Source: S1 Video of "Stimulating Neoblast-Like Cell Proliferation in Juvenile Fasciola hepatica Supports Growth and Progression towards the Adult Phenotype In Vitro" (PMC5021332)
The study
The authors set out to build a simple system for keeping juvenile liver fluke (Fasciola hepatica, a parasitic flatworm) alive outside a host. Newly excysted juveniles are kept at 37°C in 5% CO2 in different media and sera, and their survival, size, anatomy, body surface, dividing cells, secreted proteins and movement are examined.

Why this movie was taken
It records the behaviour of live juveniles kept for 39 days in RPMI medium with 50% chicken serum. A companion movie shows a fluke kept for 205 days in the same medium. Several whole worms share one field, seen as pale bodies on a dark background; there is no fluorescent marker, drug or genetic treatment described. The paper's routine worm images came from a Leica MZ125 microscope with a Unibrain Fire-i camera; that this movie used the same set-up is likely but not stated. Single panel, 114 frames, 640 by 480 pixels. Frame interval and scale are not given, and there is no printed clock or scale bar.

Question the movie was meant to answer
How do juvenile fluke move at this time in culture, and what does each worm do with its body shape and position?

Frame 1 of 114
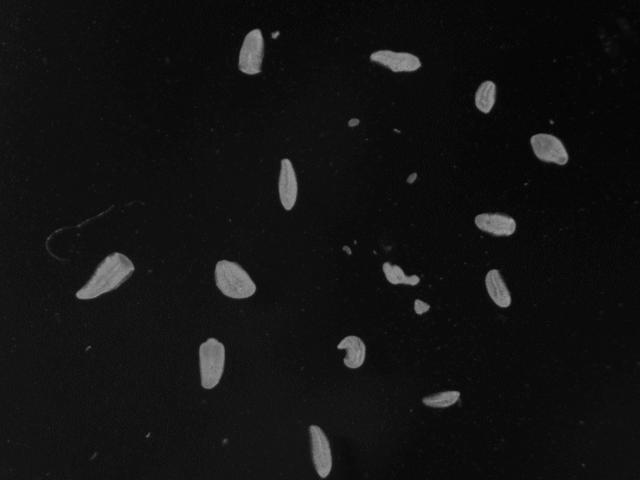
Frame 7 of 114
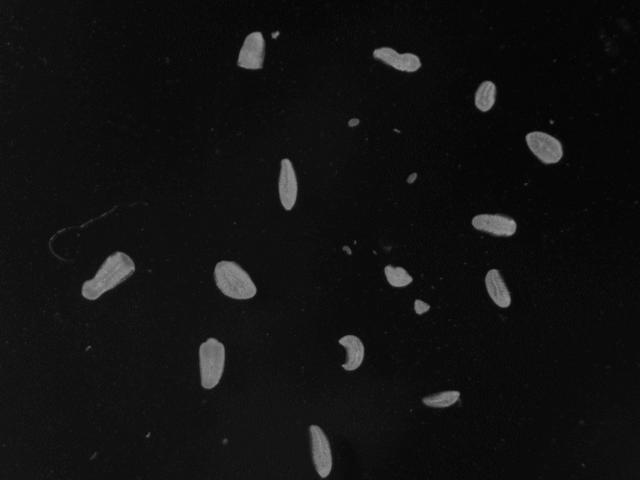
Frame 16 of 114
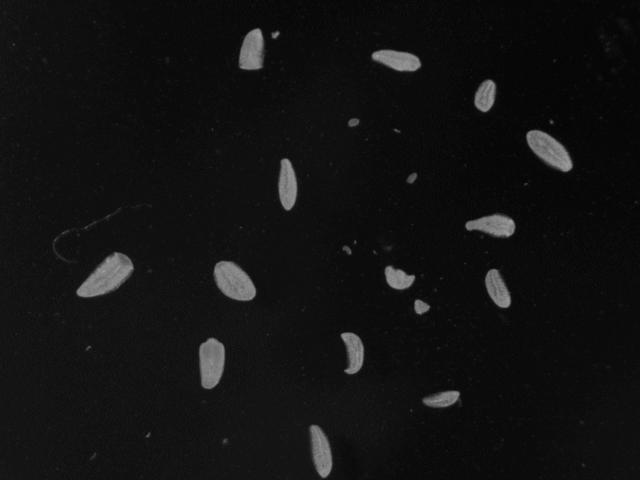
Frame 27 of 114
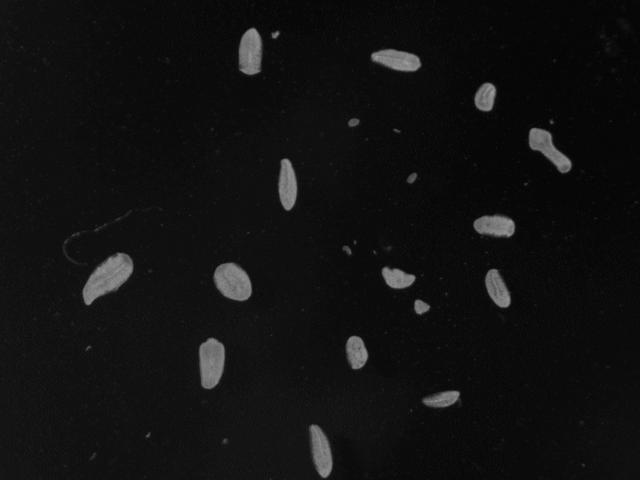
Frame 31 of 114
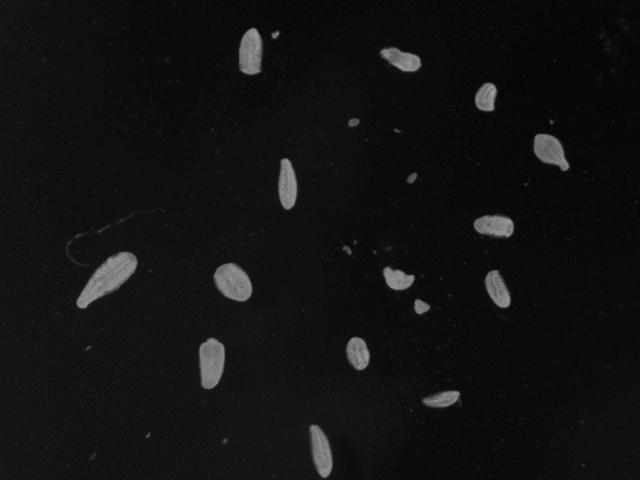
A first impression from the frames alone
Waists may recur on a slow beat of roughly 30 frames. Seen in sampled frames: the outer oval shows a squeeze remnant at 1, a squeeze from about 23, a brief waist at 55 and a squeeze from about 87. The thread-bearing worm shows a necked knob at 7, a waist from 33-37, a shallow waist at 75 and a waist from 101-103. Gaps are roughly 25-40 frames once failed waists are counted. Inference: a slow oscillator could start contractions, only some of which travel. With three or four events per worm this could be chance, and the arrowhead worm fits less well (knobs or waists near 4, 17, 59, 86 and 107).

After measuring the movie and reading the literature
Fluke squeezes recur, but no common beat
Young liver flukes repeatedly pinch their bodies, but in the three worms examined the pinches come at uneven intervals, and only one of 14 tracked worms shortens at near-equal intervals, too few times to show an internal clock.

The test this idea needs, many cycles at a known frame rate and at different temperatures, cannot be run on 114 frames. The tests that can be run do not support a common beat.

Juvenile flukes in this movie stay nearly in place and repeatedly extend, pinch and shorten. The first reader proposed a slow oscillator of about 30 frames whose contractions only sometimes travel. I measured body width along the axis of 14 tracked worms.

The pinches are real. In the three named worms I detected 11. Eight move away from the probing end and three stay put. The same laboratory describes normal juvenile motility as waves of circular muscle contraction from front to back, and the source paper calls this movie typical probing. Muscle type and body polarity were not tested here.

The timing is uneven. Onset gaps are 65 frames in the outer oval, 31, 26, 11 and 29 in the thread worm, and 42, 25 and 22 in the arrowhead worm. The outer oval's 30-frame spacing depends on a slight narrowing at frames 54-56 that the detector missed. With the reader's own times, two of three worms look more even than purely random timing (P 0.033 and 0.043), but not if each squeeze is followed by 8 frames of recovery (0.09 and 0.10). That such a recovery exists is inference.

One worm stands out. The outer oval shortens fully at frames 3, 33, 64 and 98, and its area autocorrelation peaks at lag 29 (P 0.017). Corrected for 14 worms P is 0.21, for seven moving worms 0.115, and for the three named worms, chosen after looking, 0.050. Partial shortenings at 44 and 82 break the pattern when they are counted, and length alone gives P 0.10-0.15. The thread worm shows no cycle, the arrowhead worm prefers 22-24 frames, and the mean of seven moving worms is flat near lag 30.

A tight clock would have been found: an injected 31-frame cycle was detected in 96-100% of trials at 5-10% jitter. At 20% jitter it was found in 60%, so a loose clock, or one in a single worm, is not excluded.

The recording shows no duplicate frames, still debris and a smoothly sliding thread. The companion movie, one older worm, shows no waists and cannot serve as a replicate.

The source paper gives no rhythm in the passages searched, and none of the eight figures opened plots movement. The travelling squeeze is known; the clock is unsupported.

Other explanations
1. A slow clock in the outer oval alone (1 of 14 worms). For: full shortenings at gaps 30, 31, 34; area P 0.017 uncorrected, 0.050 if only the 3 named worms count; the shortening near 64 has no detected waist, as a clock with failed waves would give. Against: family-wise P 0.21 over 14 worms; evenness lost at looser prominence (minima 44, 82); length P 0.10-0.15. About 13%.
2. One common clock of about 30 frames. For: the reader's gaps average 26-32 frames in 3 worms; 3 of 11 waists do not travel. Against: thread worm has no cycle, arrowhead lag is 22-24, mean over 7 moving worms about zero. Power: an injected 31-frame cycle was found in 96-100% of trials at CV 0.05-0.1, 60% at 0.2, 45% at 0.3, so a loose clock could be missed. About 5%.
3. Artefact of frame timing, lighting or vibration. For: faint common changes at a few frames. Against: still debris, smooth thread, no duplicates, no background step. About 2%.

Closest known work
Nearest: PMC4730779 (opened at keyword passages; same laboratory). It scores normal juvenile motility in 30 s videos as 'waves of circular muscle contraction travelling from anterior to posterior'. Same: the travelling waist. Differs: worms are counted, with no wave interval in the passages read. Left as new: only the interval measurements in 3 worms, and one worm's even shortenings, not established.
PMC13722327 (opened at keyword passages): juveniles contract in length on site; pixel-change score, no event timing in the passages read.
PMC5021332 (source, opened): names probing, no timing.
PMC7475519 and PMC6114109 (opened at keyword passages): no contraction timing found.
PMC5698334 (not opened; abstract): frequency and regularity of spontaneous contractions in Hydra.
Searches for rhythmic fluke contraction gave nothing on point; older muscle-recording work outside this collection was not checked.

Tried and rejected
A shared 30-frame lag (mean autocorrelation of 7 moving worms about zero). A beat in the thread worm. Significance of the outer oval after counting 14 worms (P 0.21). Skipped or repeated frames. Small necks in the outer oval at 66 and 71 in the first pass, which vanished with wider smoothing and were gridding noise. The 205-day movie as a replicate. The earlier statement that waists run along the body in every case: only 8 of 11 do.

